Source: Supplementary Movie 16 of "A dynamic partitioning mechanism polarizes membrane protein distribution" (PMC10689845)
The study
The authors film waves on the substrate-attached (ventral) membrane of Dictyostelium cells and ask how membrane proteins come to be distributed unevenly between activated "front" regions and resting "back" regions.

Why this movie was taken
It is one of a set of photoconversion experiments on different back-associated proteins. Giant cells made by electrofusion express a back-associated peripheral membrane protein fused to the photoconvertible protein KikGR; it is probably CynA, but could be PTEN, since the caption is not available. A confocal microscope is focused at the very bottom of the cell. A 405 nm laser converts molecules from green to red in a chosen area just ahead of a moving dark "shadow" region, which marks activated membrane. Left panel: unconverted protein (green). Right panel: red channel for photoconverted protein, shown in magenta. Frames are 7 s apart; the printed clock (min:s) runs from -00:07 to 01:52, with negative time apparently before photoconversion. Scale bar 10 µm.

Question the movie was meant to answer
What happens over time to the molecules converted in one patch of membrane as the green pattern changes around them?

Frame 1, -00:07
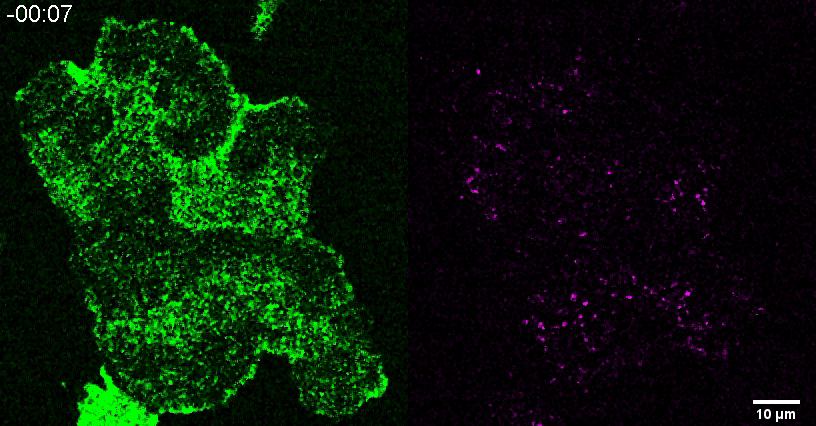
The basal membrane of this electrofused Dictyostelium giant cell is already split into resting and activated territories. In other work, an excitable Ras/PI3K/actin network fires in waves across such membranes. Activated "front" zones gain PIP3 and F-actin and change their phosphoinositides and surface charge, and back proteins such as PTEN and CynA become depleted there. Resting membrane holds these proteins through reversible lipid or charge interactions and regains them after the wave passes.

Here the KikGR-tagged back protein is dense in a broad band across the lower lobe and in a sharply bordered patch above it, while shadows occupy the rounded upper lobe and the membrane between the patch and band. These shadows are probably activated membrane, though a single frame cannot show which way they travel, and local lifting from the glass could also dim the signal. The protein still speckles the shadows, so depletion is partial.

The converted channel holds only scattered puncta, so no marked cohort exists yet. They are denser over protein-rich membrane than over the shadows, so they are probably bleed-through or a little already converted protein rather than vesicles. Conversion will tag one patch ahead of a shadow. If molecules unbind into the cytosol, the tagged signal should fade and disperse; if they stay membrane-bound, it should spread or be displaced sideways along the membrane.

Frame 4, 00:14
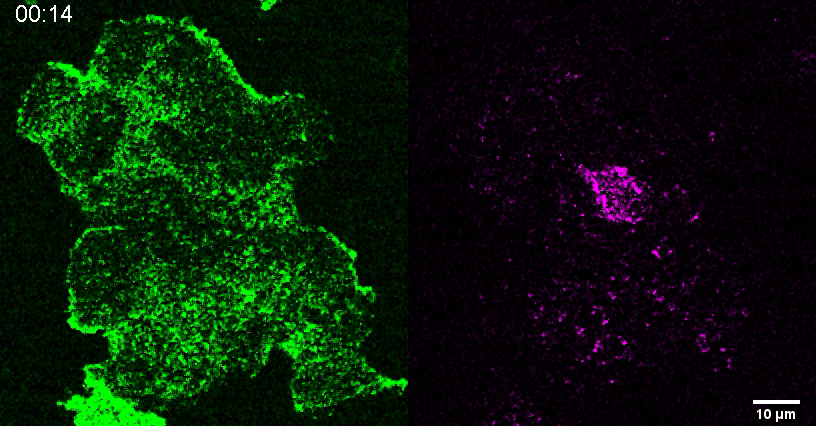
The tagged proteins are mostly still on the basal membrane, and the cohort is giving way only along its flanks. Conversion marks a square cohort within the left part of the sharply bordered resting patch. The simultaneous loss of unconverted signal there is partly conversion itself, so it cannot all be read as wave-driven depletion. Over the next 14 s the centre stays bright while the square skews into a slanted, narrower shape: its flank facing the shadow retreats about 2 µm at mid-height and 7 µm at the lower-left corner, and its upper-right corner pulls in slightly beside the shadow of the upper lobe. The patch keeps roughly 80% of its tagged signal, and no clear gain appears elsewhere.

The steady centre means that exchange with the cytosol is slow while this membrane rests. PTEN, by comparison, stays bound for about 4.6 s on low-PIP3 membrane and 1.7 s on high-PIP3 membrane [PMC6203803], so freely exchanging PTEN would probably have faded throughout. The flank loss fits two mechanisms: molecules released where the front arrives, or molecules pushed sideways. The retreating rim brightens by almost a fifth, which suggests some sideways crowding, and flow of membrane and cortex could contribute.

Meanwhile the lower lobe's left margin pushes outward by 2-3 µm over protein-poor membrane, supporting the shadow as an actin-driven front.

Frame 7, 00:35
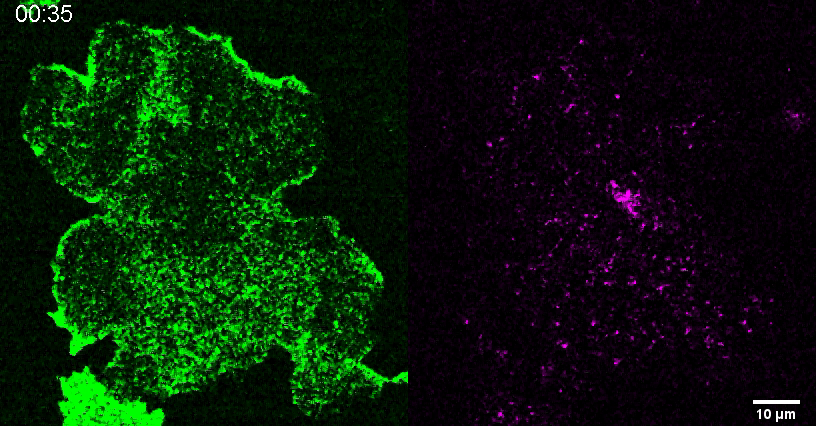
The front regions are closing in on the tagged resting patch, and the cohort keeps shrinking into the strip between them. Over 21 s it contracts stepwise to an elongated clump about 5 µm wide and 10 µm long, with only about a third of the tagged signal it had at 00:14. Its centre shifts about 3 µm to the right as the flank facing the left-hand shadow is eaten away, and faint tagged signal extends down the strip toward the lower right.

The densest part of the core brightens by about a third up to 00:28, so some molecules are probably crowded ahead of the front. That gain is far too small to account for the area lost. Tagged signal over the whole basal membrane also falls by roughly 40%, so many molecules have probably left the membrane, dispersed too thinly to register, or bleached. Release where the membrane becomes activated would explain both the loss and the intact core.

Unconverted protein narrows to a stripe in the upper lobe, whose depleted right side bulges outward, as expected for actin-driven fronts. Signal partly returns to the left part of the shadow between patch and band, suggesting recovery behind a front moving toward the patch. Tagged puncta begin to appear there too from 00:28, so the refilling membrane probably takes up some released molecules along with unconverted ones.

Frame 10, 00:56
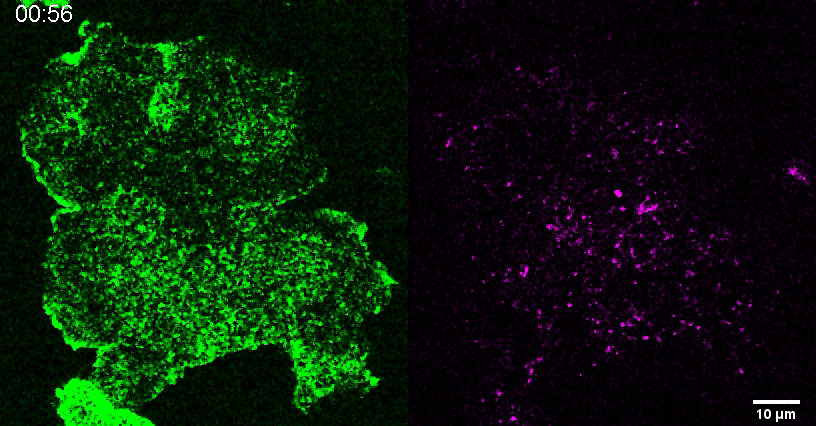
The last compact tagged core breaks up as activated membrane takes over its resting strip, while tagged molecules reappear in membrane that is returning to rest. The core is still one clump at 00:42, then splits by 00:49. By 00:56 it is a single bright punctum, perhaps an aggregate or vesicle, and a small cluster about 6 µm away, at the edge of the protein-rich lower lobe.

Tagged puncta have meanwhile gathered left of the waist, about 15 µm from the core and across still-depleted membrane, exactly where unconverted protein refills. A weaker gain follows refilling of the upper lobe's right side and the lower lobe's left flank. Tagged signal over the whole basal membrane is lowest at 00:42, about half its starting value, and then climbs to about 70%. Bleaching cannot reverse, so some molecules probably left the membrane and rebound as it recovered. Very dilute signal is undercounted, so fast sideways spread through the fronts remains possible.

The shadows probably join as the lower end of the upper lobe's resting stripe disappears, leaving depleted membrane across the waist. The upper lobe's lower-right edge extends there, while its upper-right edge withdraws beside recovering membrane. The lower lobe's left margin advances until 00:49 and then starts to withdraw as its flank refills, consistent with actin-driven activity subsiding as the back state returns.

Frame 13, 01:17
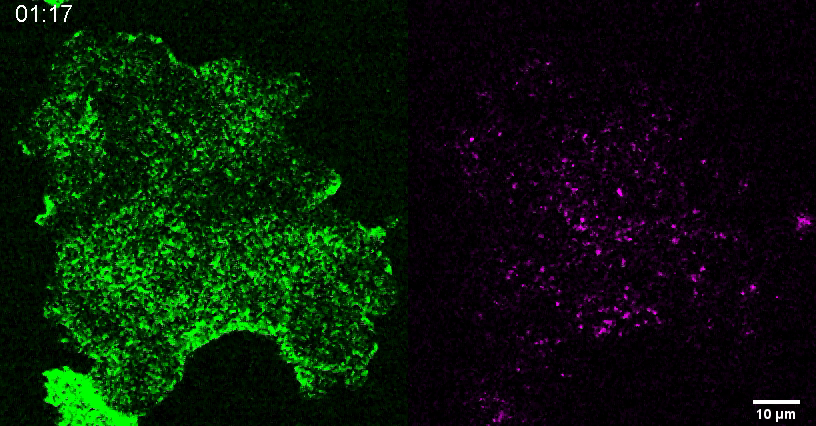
The tagged cohort has lost its last compact cluster and now reports the resting membrane at large. The cluster loosens by 01:03, leaving fine puncta across the lower lobe and the refilling right side of the upper lobe. Tagged signal over the basal membrane is back to more than four fifths of its starting value, so most molecules are again membrane-bound or back within view. From 01:10, tagged puncta also gather along the concave lower margin, where unconverted protein is dense and the edge withdraws almost 4 µm, fitting a retracting back.

The tagged share of the protein is still highest around the waist and falls with distance. The left part of the lower lobe holds about twice the converted-channel signal it had before conversion, but a smaller tagged share than membrane beside the waist, so the cohort has not fully mixed through the cytosol. The single bright punctum holds its place throughout, favouring an aggregate or vesicle over freely moving protein.

The front pattern keeps shifting. The upper lobe's resting stripe shrinks and vanishes by 01:17. In the lower-right lobe a rounded depleted zone spreads into the foot, whose sides widen while its protein-rich tip shrinks, probably a new activated zone. The waist stays only partly depleted.

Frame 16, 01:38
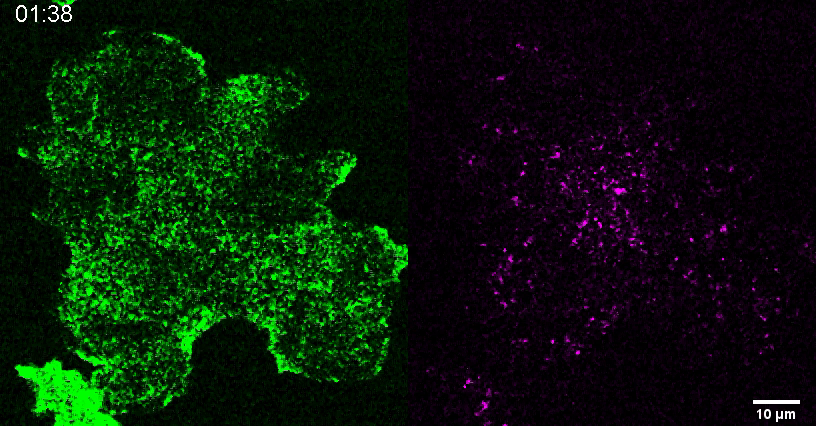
The resting membrane is being divided again, and tagged molecules return to the waist as it goes back to rest. Unconverted protein regains the central waist, where most of the cohort was first marked, and the tagged signal there doubles between 01:17 and 01:38. Over the same time tagged puncta thin in the lower lobe's new shadow and along the concave margin, although unconverted protein stays dense on part of that margin. The left part of the lower lobe shows no lasting gain. The waist therefore probably recaptures tagged molecules from its own surroundings rather than from a fully mixed cytosolic pool. They could arrive sideways or by rebinding close to where they detached; single PTEN molecules are known to hop along the membrane in this second way [PMC4161299]. Sparse puncta cannot separate the two.

The upper-left lobe rounds up into a bulge as its interior loses protein, most clearly by 01:31. The lower-right foot also rounds out with a thinned interior, and the waist's right flank extends by up to 5 µm over depleted membrane. All three fit new actin-driven fronts, although actin is not imaged. New depletion also opens on the waist's left flank and, by 01:38, inside the lower lobe above the concave margin.

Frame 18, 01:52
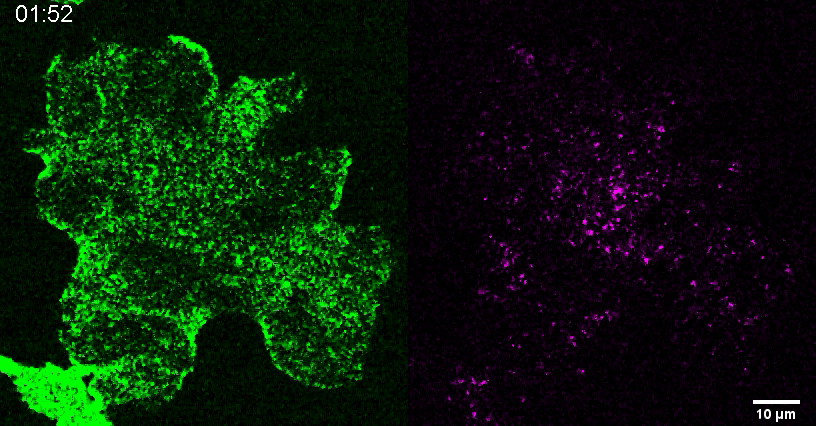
Two activated zones are now partitioning the lower lobe, and the back protein is being confined to the resting membrane between them. The shadow above the concave margin spreads toward the left flank by 01:45, narrowing the protein-rich area there to a dense strip. A second shadow below it deepens and is clear by 01:52, leaving a thin protein-rich ridge between the two, which resembles the earlier squeezing of the tagged patch. The waist's left flank rounds outward by about 3 µm into a depleted bulge, consistent with actin-driven protrusion, while its depleted right flank holds its outline and the indented edge below the left bulge stays protein-rich.

Tagged puncta remain densest in the resting waist, with others along the left strip and near the ridge, but are sparse in the main shadow. The cohort therefore still tracks back membrane. The tagged share of the protein is still far higher in the waist than in distant resting membrane, and total tagged signal is holding steady. Complete mixing through the cytosol has therefore not occurred in almost two minutes. Release followed by rebinding nearby explains this as well as sideways partitioning does, and the movie does not decide between them.

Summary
The basal membrane of this giant cell switches between resting territories, where the tagged back protein is dense, and probable activated fronts, where it is depleted. In other work, Ras/PI3K/actin excitability drives such waves, and back proteins return after they pass. At -00:07 both states coexist, without a converted cohort. By 00:14, the cohort marked in the upper resting patch has narrowed from a square to a slanted shape as the shadows beside it close in. By 00:35 it is an elongated clump about 5 by 10 µm. It splits by 00:49, and by 00:56 only a bright punctum and a small cluster stand out. From 00:28 tagged puncta gather left of the waist as that membrane refills, and later on the upper lobe's right side. The last cluster disperses by 01:17, when puncta are spread across resting membrane. Between 01:17 and 01:52 the waist refills and tagged signal there doubles, while new shadows divide the lower lobe. Rounded bulges accompany many shadows, consistent with actin-driven protrusion.

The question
The converted molecules stay put while their membrane rests, are lost from the patch's flanks as fronts arrive (00:07-00:56), and reappear in nearby membrane that is returning to rest (from 00:28, and in the waist by 01:38-01:52). The movie answers the question partly. Total tagged signal on the basal membrane falls to about half by 00:42 and recovers to more than four fifths by 01:03-01:17. With the limited brightening of the core, this favours release in activated membrane and rebinding in resting membrane, with some sideways crowding. In this study's movies of PKBR1 and Gβγ, by contrast, the cohort is displaced into a bright arc beside the shadow and largely persists for over a minute. Shuttling is the usual behaviour of peripheral back proteins, while lipid-anchored ones partition along the membrane [PMC12380181]. The tagged share stays highest near the conversion site, so mixing through the cytosol is incomplete. Background puncta, and undercounting of very dilute signal, prevent excluding fast sideways diffusion.

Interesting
First, tagged protein returns preferentially to the waist where it was marked. Molecules may rebind close to where they detach, as single PTEN molecules do when they hop [PMC4161299], or diffuse sideways. I am fairly sure of the pattern, but not its cause. Single-molecule tracking that scores gaps in membrane binding would test this.

Second, back protein is dense along several concave or withdrawing edges, such as the lower margin at 01:10-01:17. This could reflect binding favoured by retraction, or merely folded membrane. I am fairly sure of the enrichment but unsure of the mechanism. An inert membrane marker and myosin II imaging would separate these.

Third, the cohort's centre stays bright for about half a minute while its membrane rests, far longer than PTEN's binding lifetime of a few seconds [PMC6203803]. The protein may bind resting membrane more tightly than PTEN and let go only when a front arrives. I am moderately sure of the slow exchange, but the protein's identity is not confirmed. Converting a patch far from any front would measure the resting exchange rate.

